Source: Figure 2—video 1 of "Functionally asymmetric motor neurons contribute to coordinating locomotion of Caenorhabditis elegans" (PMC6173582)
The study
The authors use optogenetics, behavioural analysis and calcium imaging in C. elegans to ask what the AS motor neurons, a little-characterised class of cholinergic neurons in the ventral nerve cord, do in the locomotion circuit.

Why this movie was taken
It records body wall muscle while AS neurons are photostimulated. One worm is shown, immobilised on an agar pad with polystyrene beads. Its body wall muscles express the calcium sensor GCaMP3 (brighter when calcium rises), and its AS neurons express the light-gated cation channel ChR2. It was raised with all-trans retinal (ATR), which ChR2 needs to work; animals without ATR were the controls. Blue light (470 nm, 1.2 mW/mm2) stimulates the neurons and is also used to view GCaMP3. The opening frame is dark; a label reads 'Blue light on'. Signal is in false colour, apparently dark blue (low) to yellow-white (high). Dorsal, ventral, head and tail are not labelled in the frames supplied. Playback is stated as 3x speed; there is no clock or scale bar in those frames.

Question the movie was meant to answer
Does calcium in the dorsal and ventral body wall muscles change during AS neuron photostimulation, and if so, how and when on each side?

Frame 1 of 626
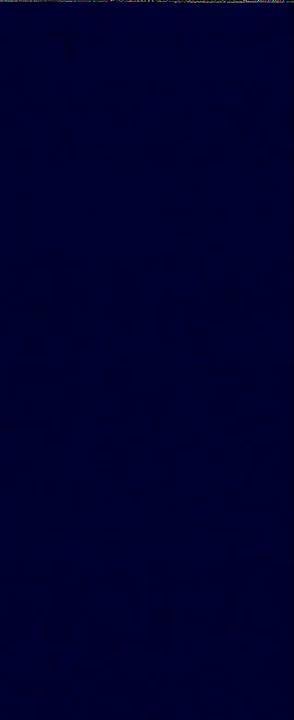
The worm's bending muscles are waiting for their motor neurons to be driven, but nothing in this frame reports their state. Body wall muscle cells line the dorsal and ventral sides of *C. elegans* and bend the body when one side contracts as the other relaxes. Acetylcholine from motor neurons depolarises them, letting in calcium through voltage-gated channels, while GABA from D-type neurons opposes this. Wiring studies place AS cell bodies in the ventral nerve cord, with processes reaching dorsal muscle and additional synapses onto VD neurons, which inhibit ventral muscle. Driving AS could therefore raise calcium dorsally and, indirectly, lower it ventrally; the experiment tests this.

With retinal bound, ChR2 should pass cations under blue light and depolarise the AS neurons, while GCaMP3 reports calcium in the muscles. Beads restrain the body, which limits movement artefacts and probably alters stretch feedback.

The AS neurons are presumably not yet photostimulated: the field is uniformly dim, and even brightened it shows no worm outline or muscle. Without excitation GCaMP3 cannot fluoresce, so this darkness does not mean low calcium. Because one light both stimulates and images, resting calcium goes unseen, and the earliest lit frames must serve as the reference.

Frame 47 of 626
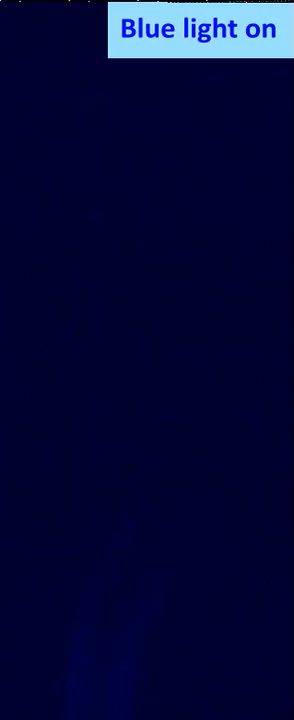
The AS neurons are just coming under photostimulation, and GCaMP3 in the body wall muscles is only beginning to be excited. The light came on between frames 45 and 47: two very faint, roughly parallel bands now stand out at one end of the field, where before there was only featureless background. They probably belong to muscle on opposite sides of the body, though which is dorsal cannot be told here.

This glow is not evidence that calcium has risen. Most of the worm is still invisible and the background has not yet brightened, so illumination is far from full, or this frame blends dark and lit exposures; it cannot serve as a baseline. In other work, ChR2 opens within milliseconds, whereas transmitter release, muscle calcium entry and the sensor's own response add further delay. The muscles are therefore probably close to their resting state, but a small early response cannot be excluded. The lack of visible muscle elsewhere does not show that those cells are inhibited.

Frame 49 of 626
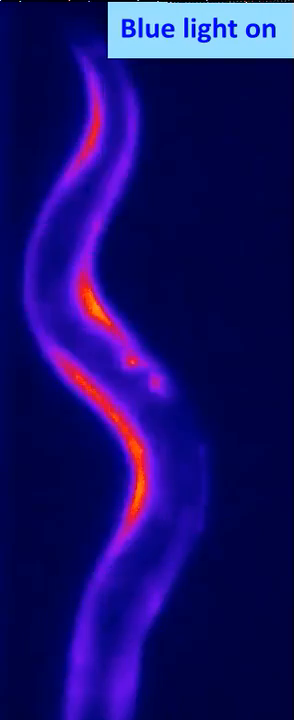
The worm's muscles show an alternating calcium pattern that follows its posture: GCaMP3 is brightest on the inner side of each of the three bends, while the muscle opposite is dimmer. That is the pattern expected of undulation, with contracted muscle facing relaxed muscle, and it was probably largely in place before AS drive could act. Contraction also packs more sensor into the inner muscle, so not all of the contrast need be calcium.

The whole animal appears within two frames, too abruptly and uniformly for a spreading muscle response, so the change is mostly the excitation light arriving. The background is not proven to have settled, so this frame may slightly underestimate the starting signal.

Two bright spots near mid-body, on one side only, may be vulval muscles; that would make this side ventral, but their identity is a guess. No AS-evoked change can be claimed yet.

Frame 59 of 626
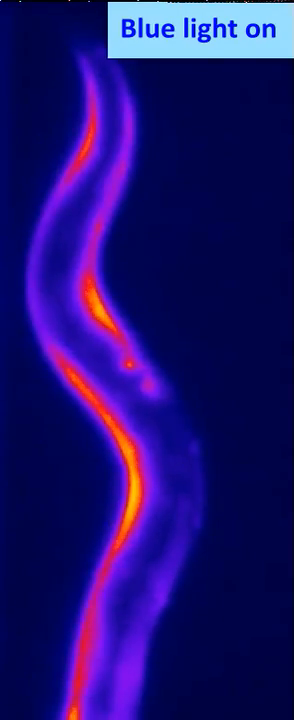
The muscles on one side of the worm are now raising their calcium, and this is the first change that fits a response to AS drive. GCaMP3 climbs steadily in the muscle opposite the putative vulval spots: the bright inner-bend segment intensifies, and the formerly dim muscle beyond it lights up to the edge of the field. Illumination was still settling until about frame 53, which lifts everything slightly, but this muscle goes on brightening after the background has levelled off, while the muscle facing it stays dim.

If those spots are vulval, the responding side is dorsal, as expected if depolarised AS neurons release acetylcholine onto dorsal muscle. Recruited VD neurons could be holding the opposite muscle low, but no clear fall is visible there, and the ventral inner bend next to the spots even brightens slightly. Inhibition is therefore unproven.

The newly active stretch brightens broadly, without an obvious travelling front. The body shifts only slightly, so movement alone is unlikely to explain the gain. Spontaneous activity or the worm's native blue-light response remain alternatives, which the no-ATR controls address.

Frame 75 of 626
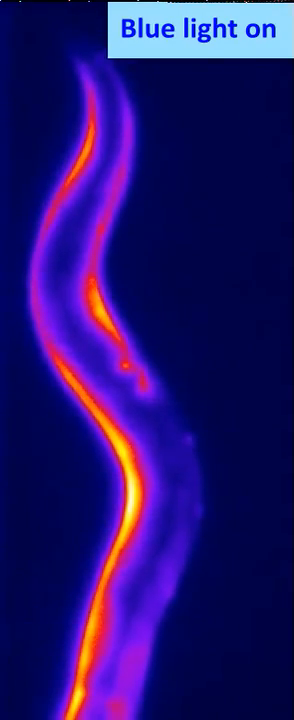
The putative dorsal muscles are still raising their calcium, and the response now runs along nearly the whole visible body. GCaMP3 climbs gradually in several places at once: the central inner bend becomes the brightest muscle in the worm, the stretch beyond it nearly catches up, and the inner bend nearest the narrow end also strengthens. Even the same-side muscle on the outside of the intervening bend brightens modestly, so the gain is not simply set by posture. Broad AS drive onto dorsal muscle probably explains this. That bend flattens slightly, as expected if its outer muscle is starting to shorten.

The opposite side responds unevenly. Its mid-body outer muscle stays dim, but its inner bend, the stretch toward the narrow end and a patch near the field edge all brighten, though less than the dorsal muscle beyond the central bend. So the ventral side has not been inhibited as a whole: weak excitation there, ongoing locomotor drive or the worm's own light response could add to AS drive. The second putative vulval spot also intensifies and elongates late in the interval, possibly a separate vulval muscle transient rather than body wall activity.

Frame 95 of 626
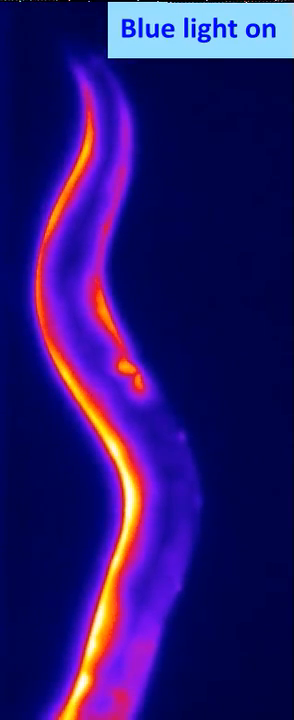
The putative dorsal muscle is now active as one nearly continuous strip, and the opposing muscle shows its first hint of a fall. GCaMP3 rises progressively along the outside of the bend near the narrow end, closing the dim gap between the two bright inner bends, while the stretch toward the field edge climbs to match the central bend. Calcium is therefore rising even where the muscle was stretched, as expected if AS neurons drive dorsal muscle broadly rather than reinforcing the existing undulation. That bend flattens further, consistent with its outer muscle shortening.

Across from it, the putative ventral inner bend gradually dims and narrows. AS-driven VD neurons releasing GABA could cause this, but flattening also spreads the sensor out, so inhibition is supported rather than shown. The neighbouring putative vulval spots brighten instead, so excitation loss is unlikely to explain the fall, and their activity appears separate from body wall muscle.

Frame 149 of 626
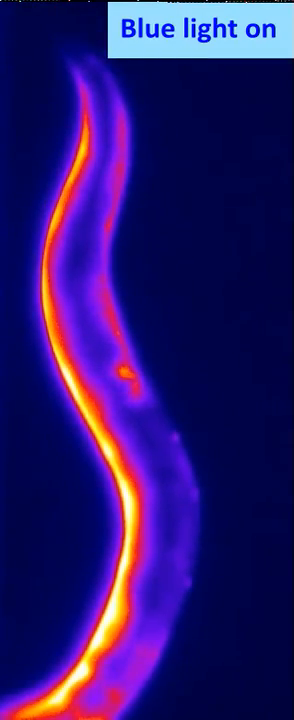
The putative dorsal muscles are now turning calcium into bending: the body near the field edge curls progressively toward their side, mostly before about frame 131, and then slows. GCaMP3 rises and its band thickens on the inside of this deepening bend. AS-driven acetylcholine release probably sustains the contraction, although shortening also packs the sensor together. Dorsal muscle on the outside of the bend near the narrow end, the last to respond, keeps gaining strongly. The central strip has reached the top of the display scale, so whether it has plateaued cannot be read, while the stretch nearest the tip peaks and starts to slip back.

Opposite, the putative ventral inner bend keeps fading, from strong to moderate signal, just as the dorsal muscle facing it climbs, while its curve flattens only slightly. Stretch alone is thus a weaker explanation, and loss of ventral excitation or VD-mediated inhibition becomes more plausible. The fall is not uniform: ventral muscle nearer the narrow end and the patch near the field edge brighten slightly.

The putative vulval spots peak at about frames 110 to 120, when the inner bend beside them is already falling, and only then dim. Sustained dorsal signal argues against general bleaching.

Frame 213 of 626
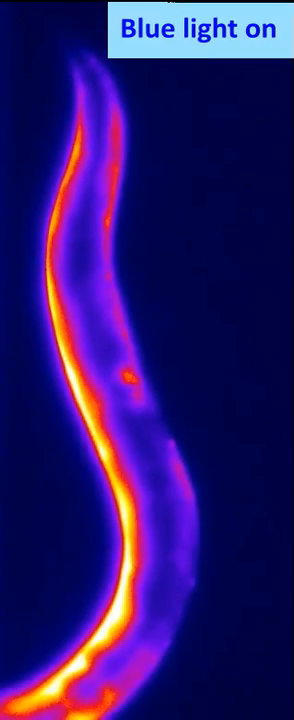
The putative dorsal muscles hold their calcium high while the ventral side reorganises locally instead of simply switching off. GCaMP3 stays strong along most of the dorsal strip, which fits sustained acetylcholine release from AS neurons, with ChR2 probably settled into its smaller steady current.

Ventral muscle beside the putative vulval spots keeps fading, while three other ventral stretches gain calcium: the one nearer the narrow end strengthens slowly, the patch near the field edge becomes clearly bright although the dorsal muscle facing it stays fully active, and from about frame 170 a new patch emerges on the outside of the central bend. Stretch should dilute the sensor at the last two, which lie on the outside of dorsal bends, so they probably show real calcium entry, and any VD-mediated inhibition cannot be uniform or complete. Escape from GABA or residual ventral motor drive could explain it.

Near the narrow end, the dorsal band dims slightly opposite the brightening ventral muscle. The neighbouring bend flattens and the central bend's apex shifts toward the field edge, so slow postural activity probably overlies the AS response. Bleaching alone cannot produce these opposite local changes.

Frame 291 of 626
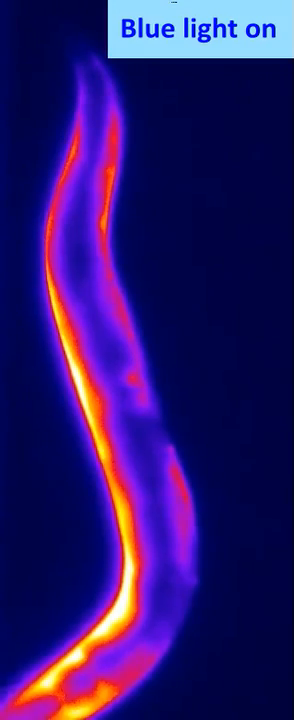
The worm's muscles are drifting from a uniform dorsal response toward a reciprocal pattern, with dorsal and ventral calcium now trading off by region. Near the narrow end, putative dorsal muscle gradually loses GCaMP3 signal while facing ventral muscle gains it. Ventral cholinergic neurons may be regaining influence there and recruiting DD neurons to inhibit dorsal muscle, though fading AS drive or synaptic depression could also contribute.

In the central bend, dorsal muscle stays strongly active, but its brightest zone moves slowly toward the field edge with the bend's apex, and the dorsal stretch between this zone and the level of the vulval spots begins to fade. Slow postural activity probably continues on top of AS drive.

The ventral patch outside this bend strengthens steadily and forms a tapered, sharply bounded stretch, suggesting one or a few spindle-shaped muscle cells. The ventral patch near the field edge gains even more, opposite fully active dorsal muscle. Dorsal and ventral muscle are thus co-active in both places, which further weakens any idea of complete ventral inhibition. The putative vulval spot keeps dimming; bleaching may add to the local losses but cannot explain the gains.

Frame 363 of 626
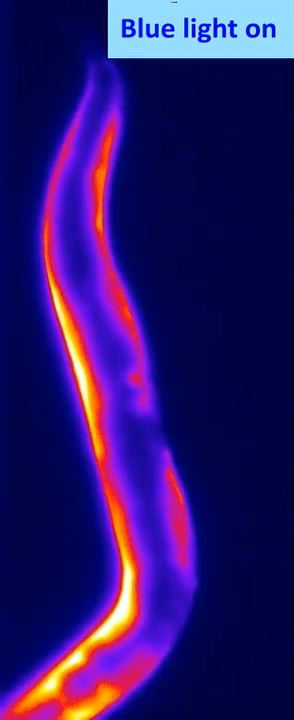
The worm's narrow end starts to swing to ventral bending, so the reciprocal pattern has become strong enough to move the body. For most of the interval the trade-off reached earlier there simply holds: ventral and dorsal GCaMP3 near the tip hardly change until about frame 349. Then putative ventral muscle gains, the facing dorsal muscle fades and the tip tilts ventrally, all together. Calcium does not visibly lead the movement, so ventral shortening and dorsal stretch may exaggerate the contrast, although muscle activity remains the likely driver. Ventral cholinergic drive with DD-mediated dorsal inhibition is a likely cause; if this end is the head, head motor neurons could contribute.

Ventral muscle leading toward the putative vulval spots gains signal throughout, recovering from its earlier fall. The ventral patch outside the central bend strengthens as the dorsal muscle facing it dims, so reciprocity may be emerging there too, qualifying my emphasis on co-activation. Dorsal muscle on either side of this weaker stretch stays bright, so AS drive probably persists, with local circuits increasingly shaping its effect.

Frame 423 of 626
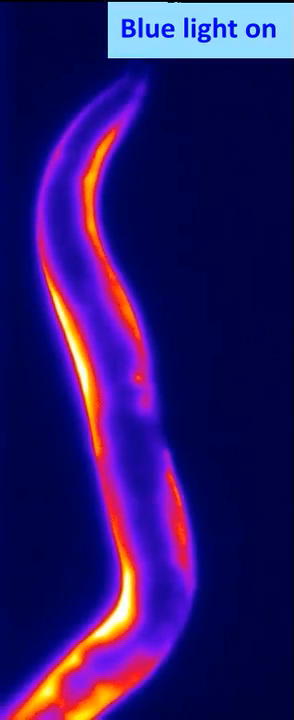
The narrow end completes its switch to ventral bending and then nearly settles. Putative ventral muscle there keeps raising its calcium as the tip curls toward it, mostly before about frame 403, while the facing dorsal muscle dims to a faint band. GCaMP3 still rises slightly after the curling slows, so packing of the sensor by shortening is unlikely to explain the whole gain.

The dorsal active zone retreats from this end toward mid-body, while ventral muscle leading to the putative vulval spots gains. The reciprocal pattern is therefore extending along the body, possibly as a very slow bending wave held back by the beads; its direction cannot be called forward or backward without knowing head from tail.

Farther along, dorsal muscle facing the ventral patch weakens further as that patch strengthens slightly, which supports reciprocity there. The central dorsal bend stays bright, so residual AS drive probably persists, with declining ChR2 current, synaptic depression or bleaching possibly adding to the dorsal losses.

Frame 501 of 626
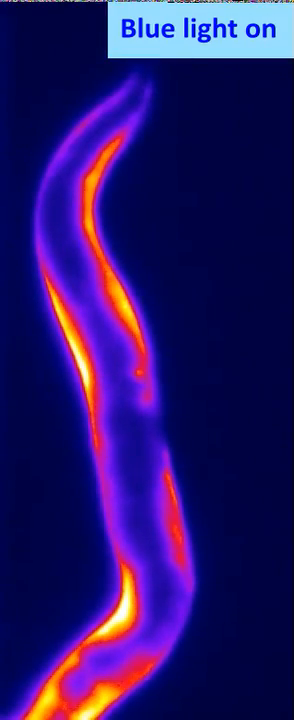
The worm's dorsal response is breaking into separate active zones while its mid-body posture hardly changes. The putative dorsal strip, nearly continuous at frame 95, fades gradually between the narrow-end side and the central bend, leaving a dim gap by frame 501. Both zones shrink but keep bright cores, so residual AS drive probably still sustains them. With little bending to stretch this muscle, the gap probably reflects falling calcium, with bleaching contributing.

Ventral muscle leading to the putative vulval spots gains GCaMP3 signal steadily, extending the reciprocal pattern from the narrow end. Near the field edge dorsal muscle also fades while facing ventral muscle gains, and the body there partly uncurls, a second reciprocal shift. The ventral patch facing the dorsal gap only holds level, however. This tempers my earlier case for reciprocity there: waning AS drive or synaptic depression could explain the dorsal loss as well as DD inhibition.

Near the tip, dorsal muscle brightens faintly late in the interval as the ventral edge thins, possibly the start of another local reversal.

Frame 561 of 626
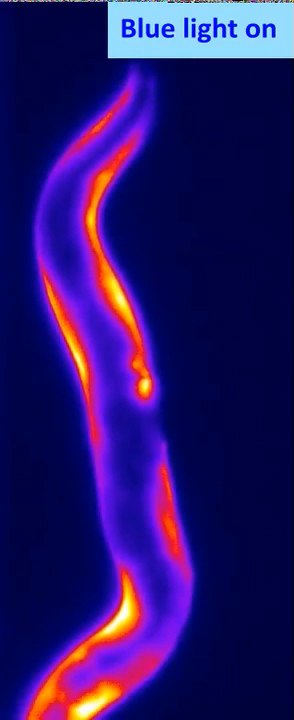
The narrow end begins another reversal, confirming the hint in my last note. Putative dorsal muscle near the tip gains GCaMP3 signal steadily, while the facing ventral muscle fades nearest the tip and the tip tilts slightly dorsally. Ventral activity meanwhile strengthens toward mid-body, and the mid-body dorsal zone weakens. This looks like a slow bending wave travelling away from the narrow end, which would match forward locomotion if that end is the head and backward if it is the tail. Uniform AS drive cannot explain the pattern, so alternating local motor activity, probably with reciprocal D-neuron inhibition, appears to dominate there. The central dorsal bend stays bright, so AS drive may persist.

The putative vulval spots brighten again from about frame 511. The nearer one peaks by about frame 530 and then eases, while the farther one keeps climbing to about frame 550 and becomes more compact, perhaps by contracting, so they behave as separate cells or cell groups. Bleaching therefore cannot account for all their earlier dimming. Their rise accompanies neighbouring ventral muscle, so a shared input is possible.

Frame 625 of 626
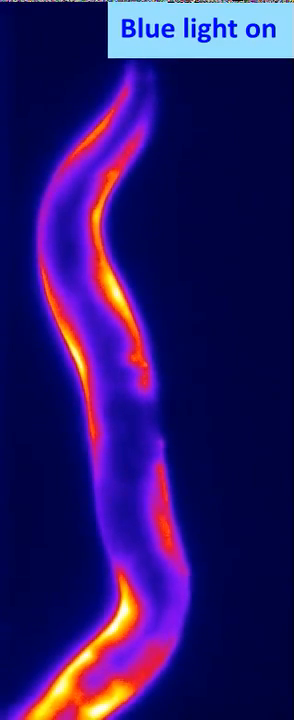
The worm's dorsal activity is shifting toward the field edge, where putative dorsal muscle regains calcium and pulls the body slightly toward its side. GCaMP3 climbs steadily from the central bend into the neighbouring dorsal strip, most clearly before about frame 593, as the slight ventral curl there straightens. This expansion, together with further dorsal gain and slight ventral fading toward the tip, fits the slow wave proposed earlier. Local motor activity probably drives it on top of residual AS input, although shortening also concentrates the sensor. The facing ventral patch stays bright, and ventral muscle beside it gains slightly, so reciprocity remains incomplete.

The farther putative vulval spot fades from about frame 570, steeply at first, while most neighbouring ventral muscle stays active, so any shared input is not a fixed coupling.

Stimulation is still on, so recovery is not tested. This worm shows an early, broad dorsal rise with a local ventral fall, followed by regional alternation; attributing these to AS neurons rests on the no-ATR controls.

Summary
AS motor neurons are thought to excite dorsal muscle with acetylcholine and, through VD neurons, inhibit ventral muscle. Here ChR2 should depolarise them while GCaMP3 reports muscle calcium. Times are frame numbers, since no clock is shown. I call the side opposite two putative vulval spots dorsal, which is an inference.

The field is dark until about frame 47, and excitation settled only by about frame 53, when the inner muscle of each bend was already brighter. By frame 95, calcium had risen along nearly the whole dorsal strip, the stretched muscle on the outside of one bend responding last. By frame 149 the body had curled dorsally near the field edge, and most of the dorsal strip stayed high to about frame 213. One ventral inner bend brightened slightly, then faded from about frame 75, while other ventral muscle gained calcium.

By frame 291 calcium near the narrow end had shifted toward the ventral side; from about frame 349 that end bent ventrally, and by frame 561 it was reversing. At frame 625 both sides carried separate active zones, probably because local motor activity reshaped a persisting AS drive.

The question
Partly. Calcium changes on both sides, but differently. The putative dorsal muscle rises early and broadly (frames 53 to 95), stays high along most of its length to about frame 213, at the top of the display scale in places, then breaks into zones, with a gap by frame 501. The ventral side shows no uniform fall: the inner bend beside the putative vulval spots fades between about frames 75 and 213, as the dorsal muscle facing it rises, and later recovers beyond its starting brightness. The narrow-end stretch, a patch outside the central bend and, most strongly, a patch near the field edge gain instead. VD-mediated inhibition is thus plausible but local at most, and unproven. Side identity is inferred, no pre-light baseline exists, and one worm without its no-ATR control cannot establish that AS neurons caused these changes.

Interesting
1. Dorsal and ventral activity alternates slowly near the narrow end under constant light, with active zones shifting toward mid-body (frames 291 to 625). A motor rhythm may survive, or be provoked by, tonic AS drive; in the paper's freely moving ChR2 worm, undulation likewise continues under blue light while the track loops into circles. I am confident of the alternation and less so of a travelling wave. Kymographs with head and tail marked, against no-ATR worms and worms with silenced B- or A-type neurons, would test this.

2. Two ventral patches gain calcium on the outside of dorsal bends: a tapered, sharply bounded one at the central bend (frames 170 to 423) and a brighter one near the field edge, at first with facing dorsal muscle still active. A few muscle cells may escape inhibition. I am fairly confident that calcium rises. A calcium-insensitive red reference in muscle would correct for stretch, and GABA mutants would test escape.

3. The two putative vulval spots brighten, fade and brighten again (from about frame 511), the second time peaking one after the other, and only sometimes alongside neighbouring muscle. AS activity might reach egg-laying muscles, but spontaneous activity is equally possible and their identity is uncertain. A vulval-muscle-specific sensor, with and without ATR, would resolve this.

